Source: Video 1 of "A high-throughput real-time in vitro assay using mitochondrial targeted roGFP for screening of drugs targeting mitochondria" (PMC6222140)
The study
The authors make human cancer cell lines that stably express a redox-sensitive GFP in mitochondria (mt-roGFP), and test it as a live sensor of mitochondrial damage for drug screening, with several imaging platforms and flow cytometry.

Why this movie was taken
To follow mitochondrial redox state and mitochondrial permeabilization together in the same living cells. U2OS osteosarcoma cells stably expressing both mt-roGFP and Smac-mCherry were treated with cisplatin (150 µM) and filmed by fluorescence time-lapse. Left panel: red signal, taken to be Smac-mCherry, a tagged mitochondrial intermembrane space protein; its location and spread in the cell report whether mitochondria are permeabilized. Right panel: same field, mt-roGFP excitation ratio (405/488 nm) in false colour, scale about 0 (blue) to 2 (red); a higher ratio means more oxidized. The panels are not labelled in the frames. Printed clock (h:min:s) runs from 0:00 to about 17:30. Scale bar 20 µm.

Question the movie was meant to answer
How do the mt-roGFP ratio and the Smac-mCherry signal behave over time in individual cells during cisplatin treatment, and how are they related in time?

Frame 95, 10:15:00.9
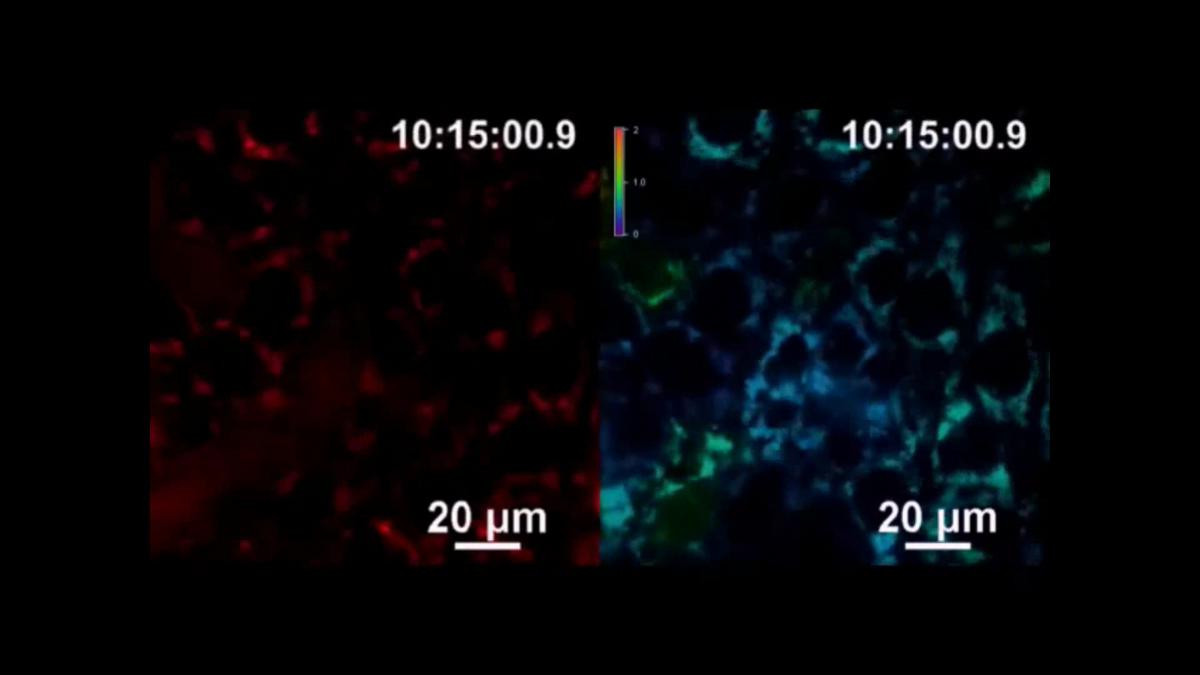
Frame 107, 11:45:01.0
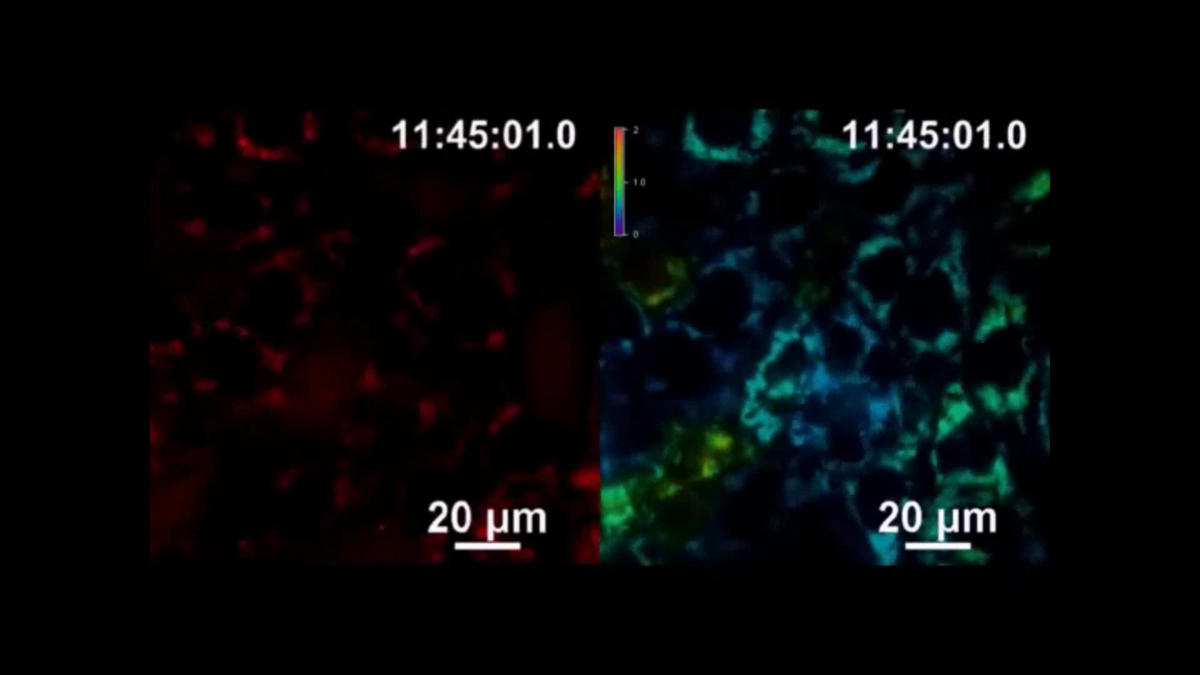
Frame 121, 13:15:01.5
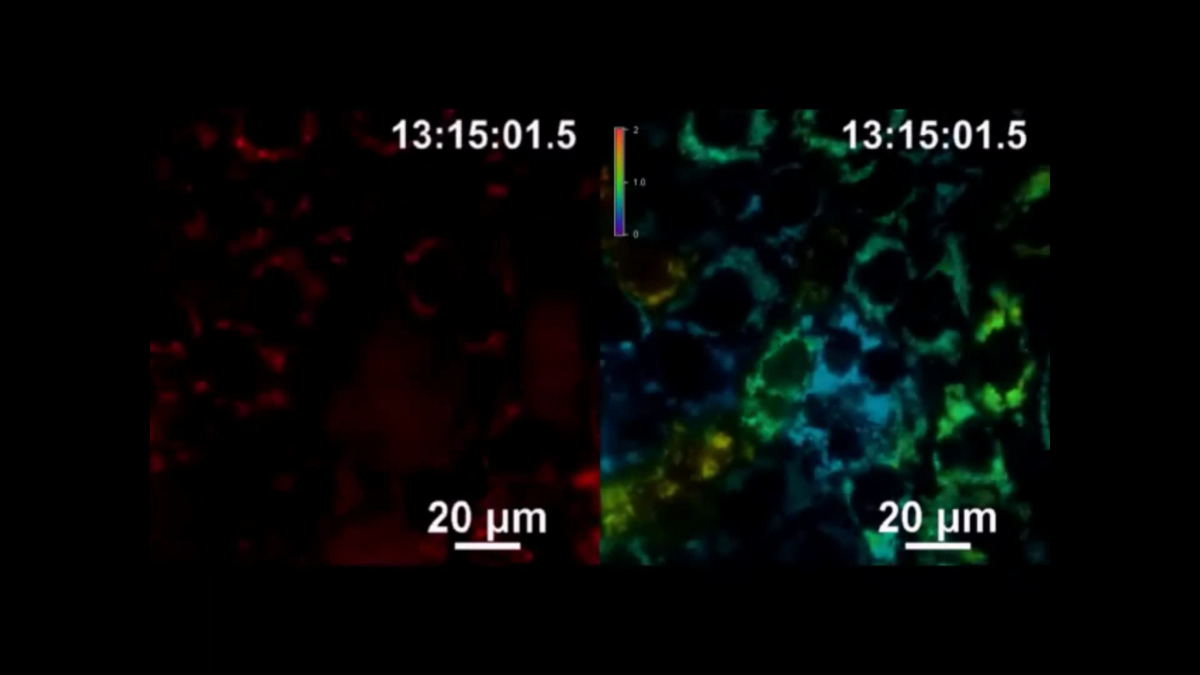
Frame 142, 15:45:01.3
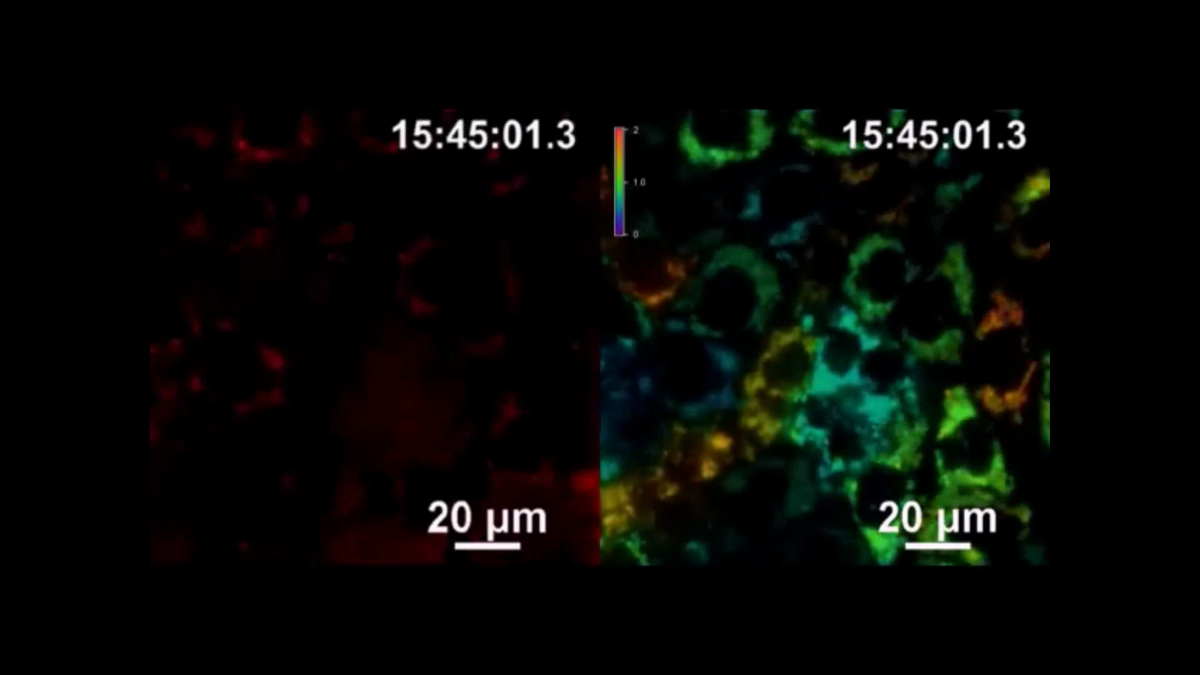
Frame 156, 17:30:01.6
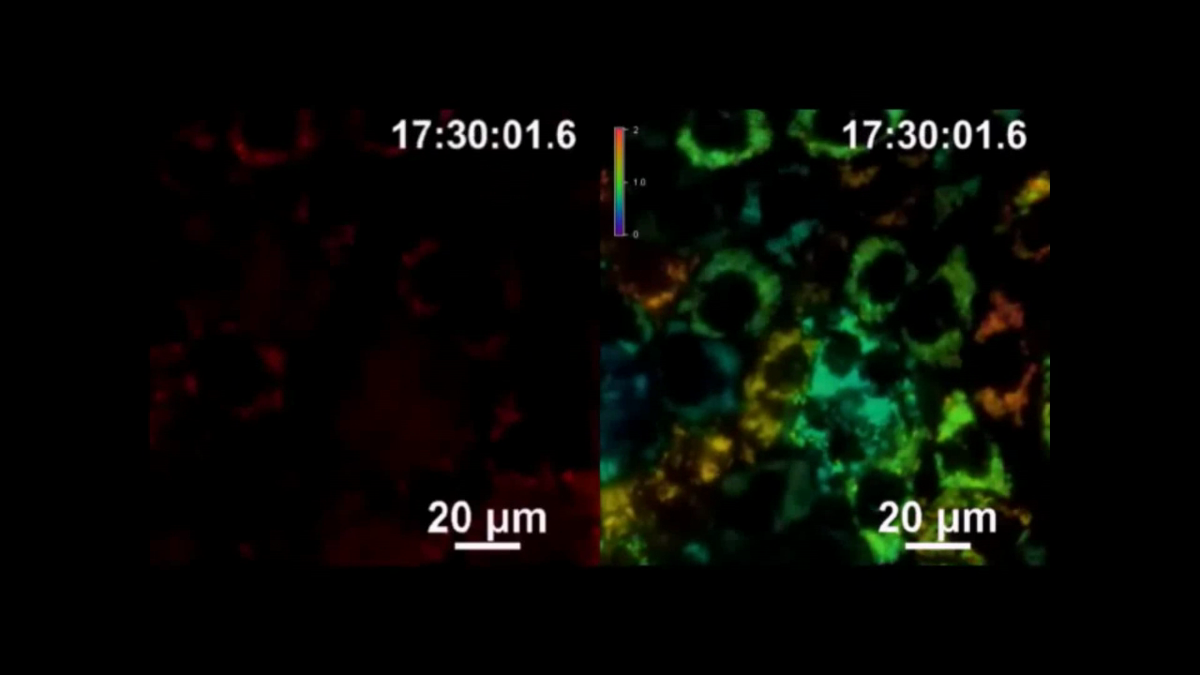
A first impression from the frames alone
Two different endings: gradual oxidation with probe over the nucleus, or an abrupt jump with probe kept in clumps. Seen: both cells become hazy for Smac and later lose the haze. In the cell left of centre, mt-roGFP fills the nuclear area by about 12:45, Smac disappears by 13:15, and the ratio then climbs gradually past mid-scale without a jump, ending below the right-edge cell. In the right-edge cell the nuclear area stays dark, the mt-roGFP clumps stay compact on both sides of it, and both clumps jump together between 14:15 and 14:45-15:15 to near the top of the scale. Inference: these may be separate terminal routes. In one, the inner membrane leaks early and the probe mixes between compartments. In the other, the matrix stays closed until reduction collapses, perhaps when the plasma membrane ruptures. The notes treat both as one sequence.

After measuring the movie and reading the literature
Two cell-death endings look like one sequence
The two dying cells said to end in different ways both start oxidizing their mitochondria several times faster when the released Smac signal disappears, as do three of five other cells counted, and the 'filled' nucleus in one is mainly a colour change rather than more probe.

The claim was that two cisplatin-treated cells die by separate routes: one leaks its matrix probe early and oxidizes gradually, the other keeps it in clumps and oxidizes abruptly. Tests that would settle this (membrane dye, TMRM, caspase inhibition, z-stacks, raw 405/488 images) cannot be run on this movie, and no other movie of the paper that I opened carries Smac (0 of 5).

What is there. In both cells Smac-mCherry goes from spots to haze, and the haze vanishes within one or two 15 min steps: by 13:15 in the left cell, about 14:30 in the right-edge cell. The right-edge nucleus stays dark, its clumps reach 1.7-1.8, and the left cell ends near 1.35.

What is not there. The left cell does not climb evenly: its rate goes from about 0.07 to 0.33-0.37 per hour at Smac loss. The right-edge cell goes from about 0.18 to 0.48, haze-free cells 0.04-0.09. Across seven haze-losing cells, acceleration peaks within 15 min of haze loss in five (1.4% by chance). Two cells, B and S, do not fit, and without the two named cells the test is not significant (p = 0.25). So I claim a shared step for the two named cells and three others, not a rule.

The nuclear fill in the left cell is mostly a colour change. Brightest-channel brightness at 12:42 equals that at 7:30, while luminance rises from 2-4 to 18-21 as dim blue turns dim green. There is, however, a temporary rise at about 11:00, with Smac release, larger than the rim's. Overlying or out-of-focus mitochondria are likeliest; a small leak is not excluded.

End ratios (1.26-1.75) and steepest-hour rises (0.20-0.50) show no clear gap, though seven cells cannot exclude two groups. Cell A has signal over its nucleus and still ends at 1.67. In A and B some probe may truly have leaked, but the signal is very dim.

The source paper already reports a secondary rise after Smac release and suggests secondary necrosis; its Fig. 2D marks both cells as the same two-step sequence. A related FRET study shows soluble probe lost and mitochondrial probe kept at necrosis, and matrix leakage is known in U2OS under caspase inhibition. The two-route reading is unsupported; the real part is already in the paper. Membrane rupture as cause is untested.

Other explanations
1. Two terminal routes, inner membrane leaking early in one (about 10%). For: different nuclear appearance, end ratio and 30 min rise (0.32 v 0.17); left nuclear brightness rises for a time at Smac release. Against: both named cells (2 of 2) accelerate at Smac loss; no clear gap in seven cells; cell A combines nuclear signal with a high ending; left nuclear signal (14-16) remains up to 4 h after the larger Smac-mCherry has gone, unlike a freely soluble 27 kDa protein.
2. Left nuclear signal is out-of-focus or overlying mitochondria (about 65%). For: 20x 0.7 NA fluorescence microscope; nuclear ratio near the same-cell rim (0.61 v 0.64 at 12:30, 0.70 v 0.68 at 13:06); brightness 0.13-0.23 of the rim. Against: temporary rise at Smac release exceeds the rim's; ratio 0.07-0.3 below the rim from 14:00; no z-stack.
3. Real probe leak in 2 cells, A and B (about 20-25%). For: B's nucleus is half as bright as its rim at Smac release; A's nuclear ratio exceeds its rim (1.60 v 1.25 at 12:30). Against: very dim (4-40 of 255), so background or autofluorescence may set the ratio; B's nucleus is not more oxidized than its tight rim at 9:30 or after 12:30.
4. Field-wide drift (<5% as whole cause). Haze-free cells rise to 0.9-1.05, but at 0.02-0.09/h.

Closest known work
Nearest: PMC6222140 (opened), same movie: biphasic rise, secondary necrosis suggested, both cells marked as one sequence. Left as new: only timing of the faster rise against haze disappearance (5 of 7 cells), and that the nuclear fill is mostly colour.
PMC5253725 (opened): single-cell imaging with FRET caspase probe plus mitochondrial DsRed; soluble probe lost suddenly at necrosis, mitochondrial probe retained. Same logic, no redox readout.
PMC6120664 (opened): U2OS under caspase inhibition; inner membrane extrudes and permeabilizes, and matrix TFAM-mClover escapes from some mitochondria 10-100 min after outer membrane permeabilization. Relevant to the leak reading; differs in drug, caspase state, probe, resolution.
PMC12697764 (passages opened): cisplatin causes secondary necrosis after caspase activation in HeLa; no mitochondrial redox found in the passages read.
PMC6023615 (search listing only): single-cell roGFP heterogeneity in yeast, not apoptosis.

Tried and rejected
Nuclear fill as lasting extra probe in the left cell: brightness at 12:42 equals 7:30 while luminance rises several-fold; a temporary rise at about 11:00 stays unexplained. Two slope groups: no clear gap in seven cells. Abrupt versus gradual: both named cells accelerate at Smac loss. Coupling in every cell: fails in B and S, and not significant without the named cells. Field-wide change as sole cause: haze-free cells rise far more slowly. Spliced or repeated frames: each time point is held 2-3 frames, regular, nothing special at the events. First frame-difference script ran out of memory. Automatic loss detector misfired in cells without clean loss (M, U, top ring). Spearman of end ratio and steepest hour 0.58, p = 0.18, n = 7.

